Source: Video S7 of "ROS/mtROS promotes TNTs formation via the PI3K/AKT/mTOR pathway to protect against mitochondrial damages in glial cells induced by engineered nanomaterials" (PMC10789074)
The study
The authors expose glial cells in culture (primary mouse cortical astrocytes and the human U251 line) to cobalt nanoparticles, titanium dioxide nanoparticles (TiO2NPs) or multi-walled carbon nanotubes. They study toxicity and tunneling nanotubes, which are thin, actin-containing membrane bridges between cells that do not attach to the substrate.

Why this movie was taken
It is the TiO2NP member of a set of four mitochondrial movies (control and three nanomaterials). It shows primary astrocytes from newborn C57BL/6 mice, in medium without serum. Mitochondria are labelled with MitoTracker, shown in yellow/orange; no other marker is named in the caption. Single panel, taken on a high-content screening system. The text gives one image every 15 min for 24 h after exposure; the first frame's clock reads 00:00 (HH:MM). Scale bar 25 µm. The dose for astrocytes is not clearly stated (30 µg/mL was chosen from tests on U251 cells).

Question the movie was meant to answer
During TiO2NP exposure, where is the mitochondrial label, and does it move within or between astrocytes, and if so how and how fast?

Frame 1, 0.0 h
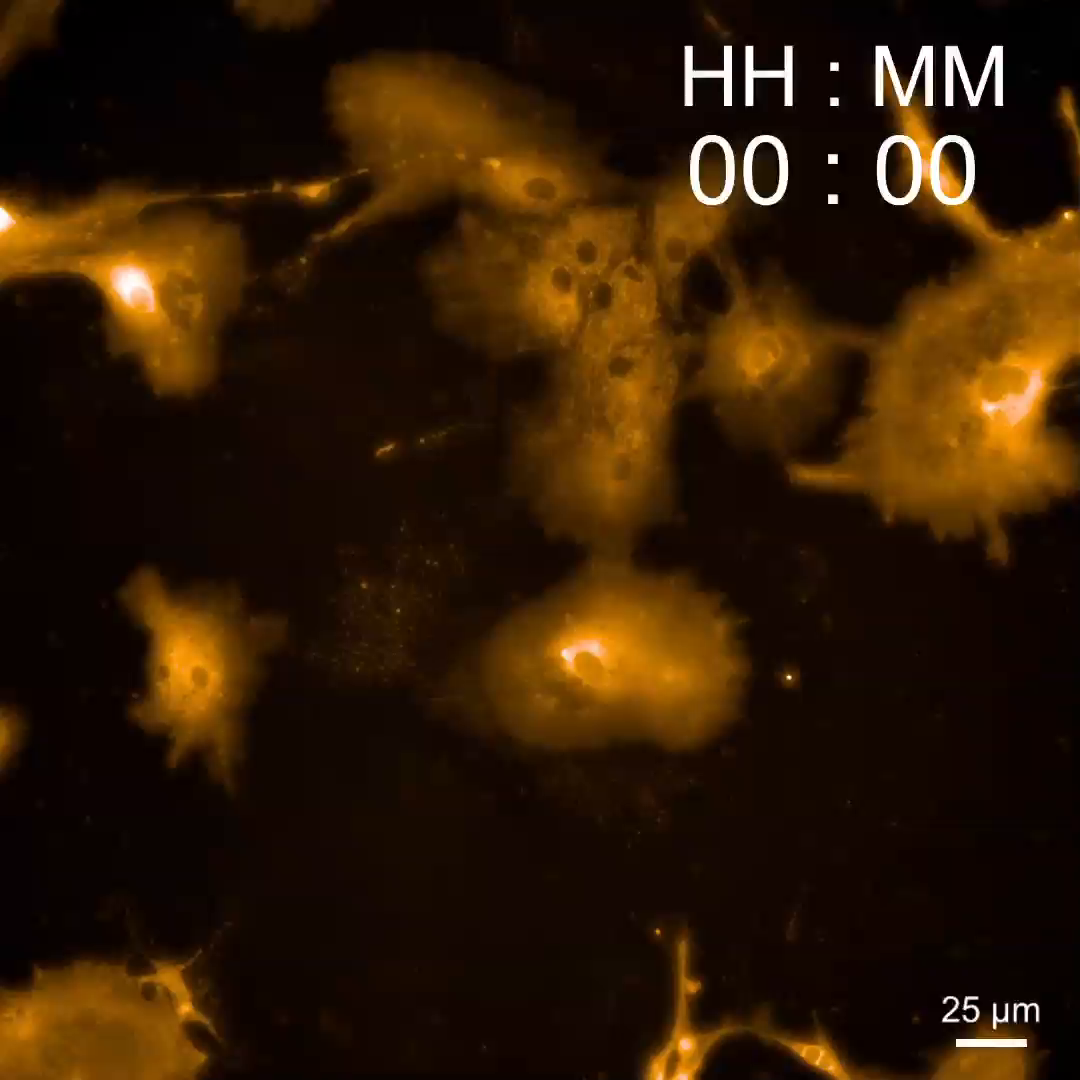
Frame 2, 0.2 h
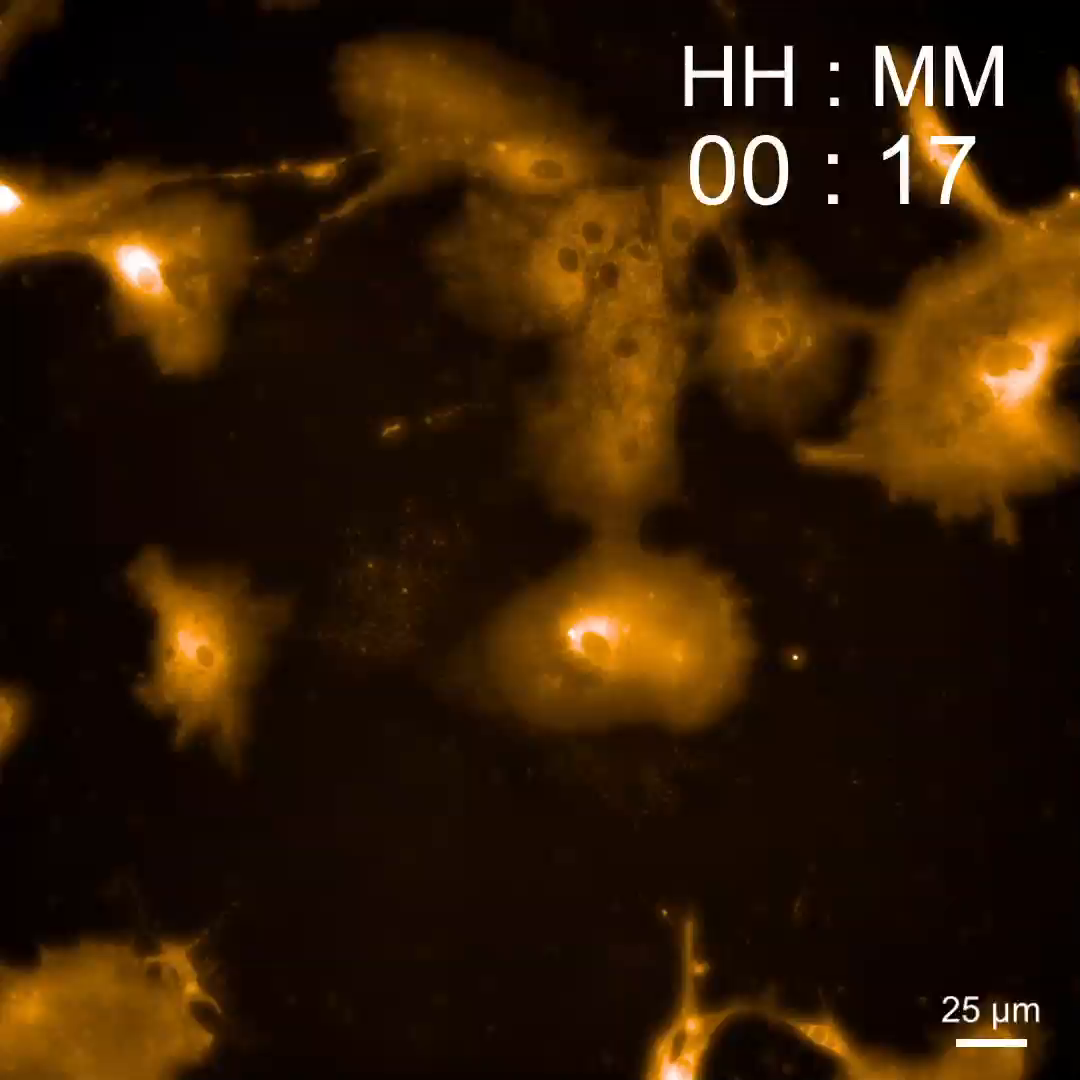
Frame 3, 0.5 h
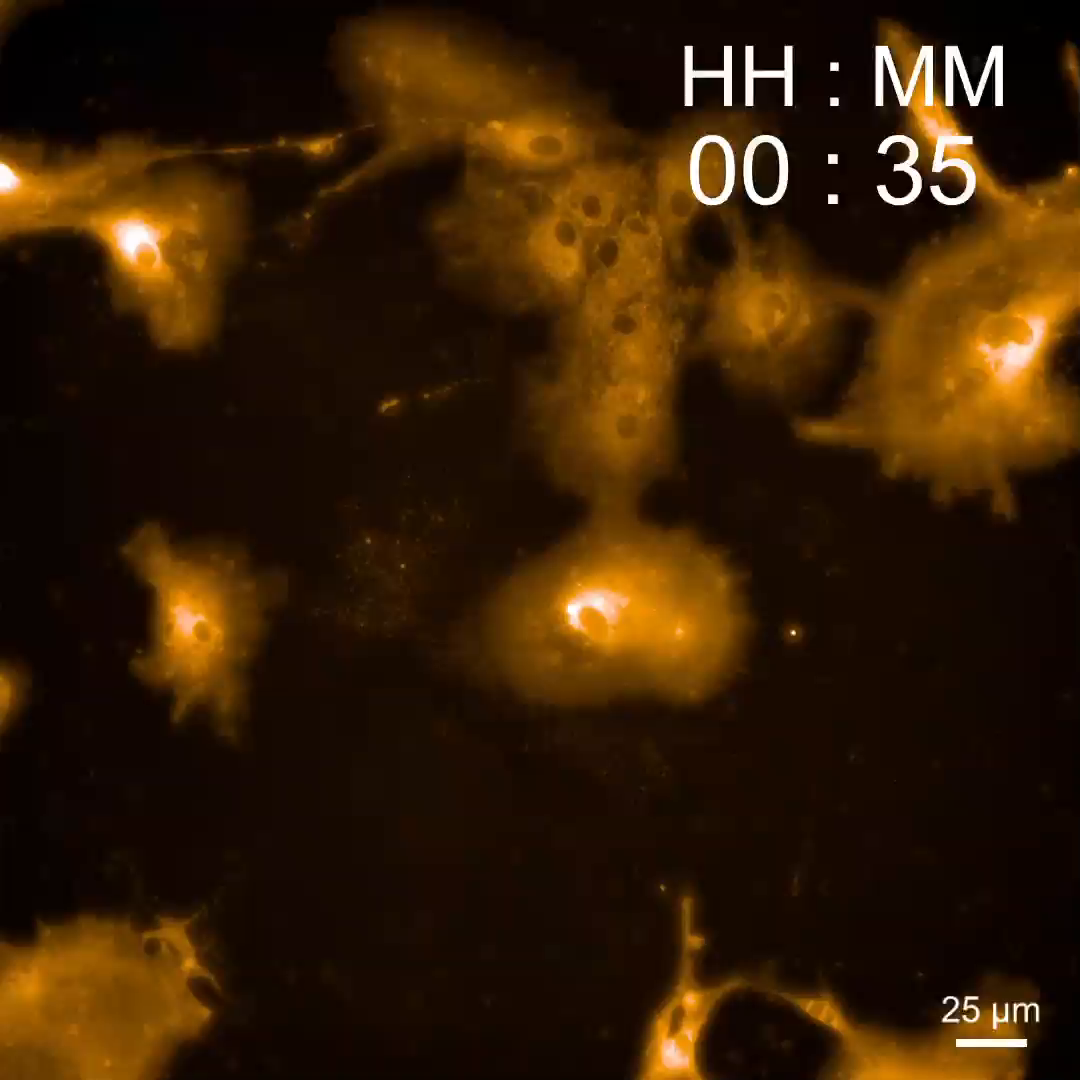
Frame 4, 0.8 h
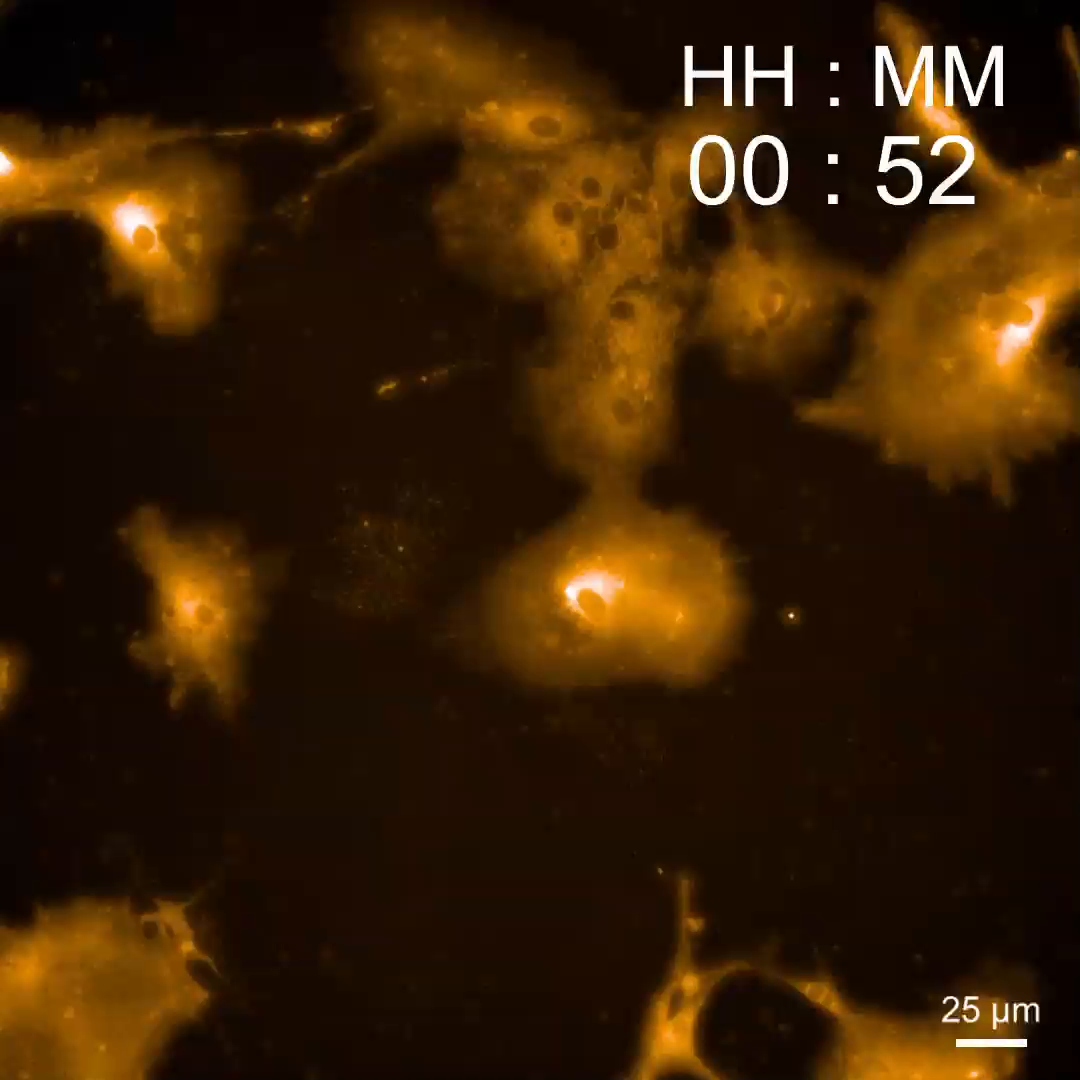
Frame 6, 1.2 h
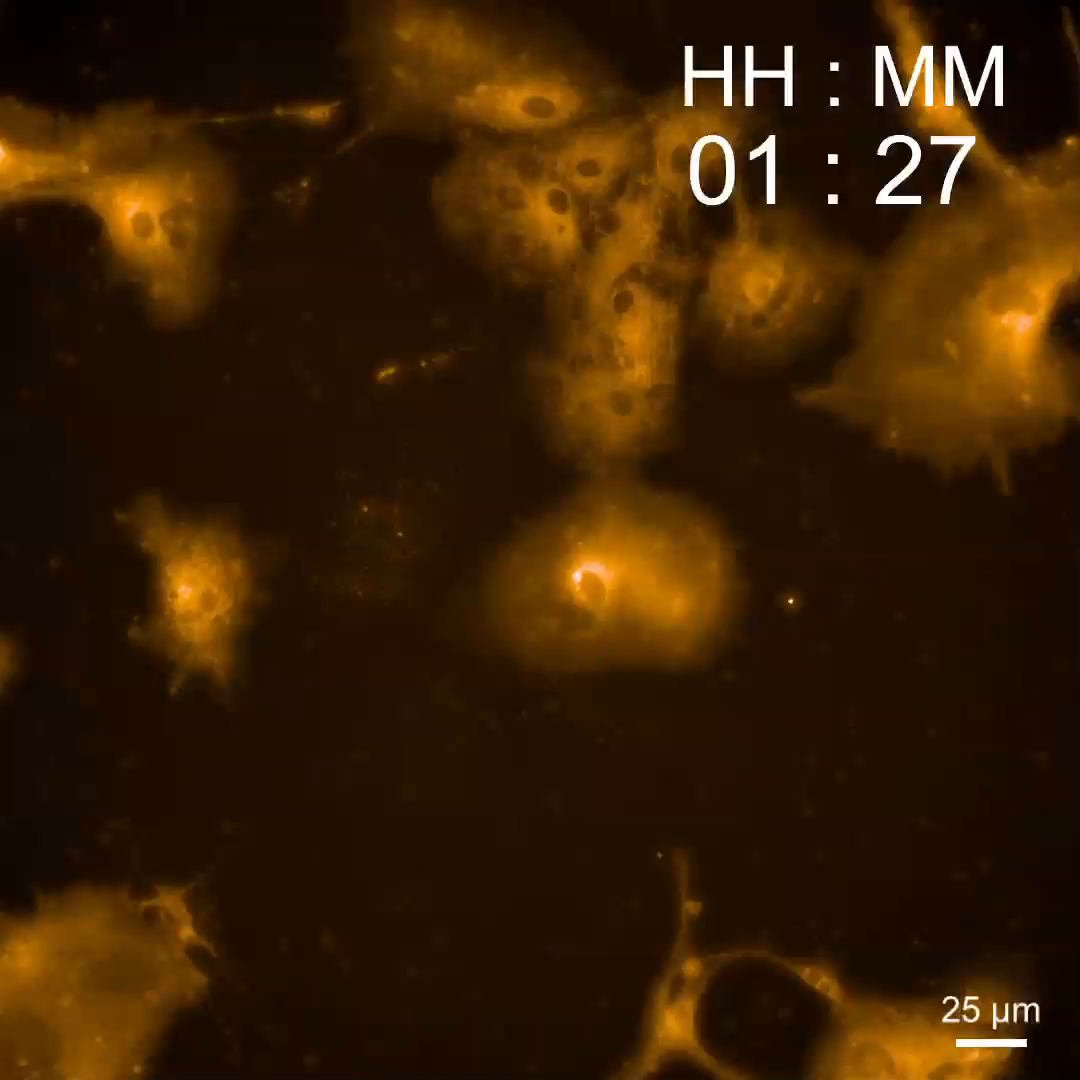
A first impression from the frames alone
Brightness ranking inverts: two of the brightest cells at the start end dim, and initially dim cells end saturated. Seen: at 00:00 the large right-hand astrocyte and the cell below the group have near-saturated perinuclear pools, while the small cell, central group and isolated left-hand cell are moderate. At the end the first two are dim and almost motionless, and the others are saturated. Uniform bleaching or a global display change cannot reverse a ranking, and early and late brightness were treated separately in the notes. Inference: heavier dye loading may make cells more prone to light-driven injury or depolarisation, or the two groups may differ in energetic state or particle load. Counter-evidence: the bright left-hand cell of the upper chain faded but seems to stay motile, and contraction thickens some cells more than others.

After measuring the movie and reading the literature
Brightest cells dim most; total dye mainly converges
In this one field the three brightest cells lost about three quarters of their mitochondrial dye in five hours and a less loaded neighbour lost half, so total dye per cell became similar, and that neighbour later looked brightest because it shrank rather than because it gained dye; unequal fading also occurs without nanoparticles.

Untested first. Membrane potential, injury, dye dose and light dose are not in these files, so no cause for the fading can be shown. The reader's inference, that heavy loading makes cells vulnerable, is not supported by what can be measured, though not excluded.

Seen. By peak, 3 of 3 brighter single cells (right, below, upper left) fall from above the isolated left cell to below it, already by frame 20. The left cell was not truly dim at first. Total label gives a different picture: totals of 4560, 2850, 2543 and 1243 become 432, 434, 410 and 344. This is convergence more than inversion, but order is not strictly kept: the left cell is 5-13% above two others in mid-movie, the top cell overtakes all three bright ones, and an assumed gamma of 1.5 or 2 would put the left cell on top.

Two stages are mixed. Early: the three bright cells keep 23-27% of their label at frame 20, while the left cell, small cell and central group keep 52-61%; changing the cut-off moves this by at most 4 points. One uniform bleaching rate cannot do that. Late: in 6 of 8 units, area and total fall while the peak rises; the two others touch the image edge. The left cell doubled its peak while losing half its total, although clipping makes its last totals too low; before clipping the trend is already clear.

Other movies. Unequal loss appears in 3 of 3, including the untreated control, so it is not specific to TiO2. Peak reversal is temporary in the control and marginal in cobalt. From 7.8 h, area and total fall in 10 of 10 units but peak rises in only 6. The late saturation is seen only with TiO2.

Load and fate. Starting total does not predict retention (rho -0.02, 19 units). Density does (-0.69), but weakly among 13 single cells (-0.51, p 0.08), with starting value on both axes.

Channel caution. Video S3 shows the DiD channel of this field, nearly identical at frame 1 (r 0.97), which suggests overlap. Heavily DiD-saturated cells stay dim here, so bleed-through is an unlikely main cause.

In print. Fig. 3B shows the end state only. Nearest opened work is MitoTracker leaving astrocytes without mitochondria; covalent retention argues against my reading. Loss to a similar residue plus compaction, 0.65. An ordinary caution about reading brightness.

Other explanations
(a) Heavy load causes light injury or depolarisation: 0.15. CMXRos can photosensitise mitochondria. Decisive tests (dye dose, light dose, potential) cannot be run. Against: starting total does not predict retention (19 units), nor does starting peak in 13 single cells. For: density trend.
(b) TiO2-specific: 0.05 for the unequal loss, since the control shows it. The late saturation was seen only here (0 of 3 others), so a TiO2 part in that stage is not excluded.
(c) DiD bleed-through: 0.07 as main cause. The channels are nearly identical at frame 1 (r 0.97, falling when frames are offset), and puncta are partly shared (high-pass r 0.93 at frame 1, 0.51 at frame 20). Against: B and R are heavily DiD-saturated yet dim; after frame 9 slopes are 0.01-0.08 in all six cells. DiD clipping prevents measuring the late contribution.
(d) Defocus: R and B look blurred early; this lowers peaks but total falls 73-76% whatever the cut-off.
(e) One uniform bleaching rate: does not fit, B keeps 24% and L 52%. Locally different bleaching is not excluded.

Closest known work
Nearest opened: PMC13030966 (passages): MitoTracker passes from astrocytes and their medium to neurons without mitochondria. Same: astrocyte dye is not a fixed mitochondrial tag. Differs: measures recipients, not unequal loss in donors.
PMC10917768 (passages): MitoTracker Red signal moves between cells without a matching protein tag; against my leakage reading, its wash test argues against simple leakage.
PMC11083894 (passages): CMXRos varies 1.5-2-fold between cells on repeated confocal imaging. Against my reading: its mean slope was upward or zero, and it calls the dye covalently retained.
PMC6009383 (abstract only was available): CMXRos plus laser lowers potential; supports the possibility of rival (a).
PMC2873464 (search abstract, not opened): TiO2 reduces bronchial cell size.
Left as new: only a description of unequal MitoTracker loss in 19 astrocytes or groups, of a known kind.

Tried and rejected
Watershed labels for the central group: swallowed by a neighbour at the end, so sums and boxes were used. Mask cut-off hiding dim cell margins: tested, at most 4 points. DiD bleed-through as main cause: unlikely, not fully testable. Starting total load as predictor: none. 'Ranking of totals preserved': too strong, dropped, because L and T overtake others in part. Searches found no astrocyte study linking starting MitoTracker brightness to later loss; titles and abstracts only.

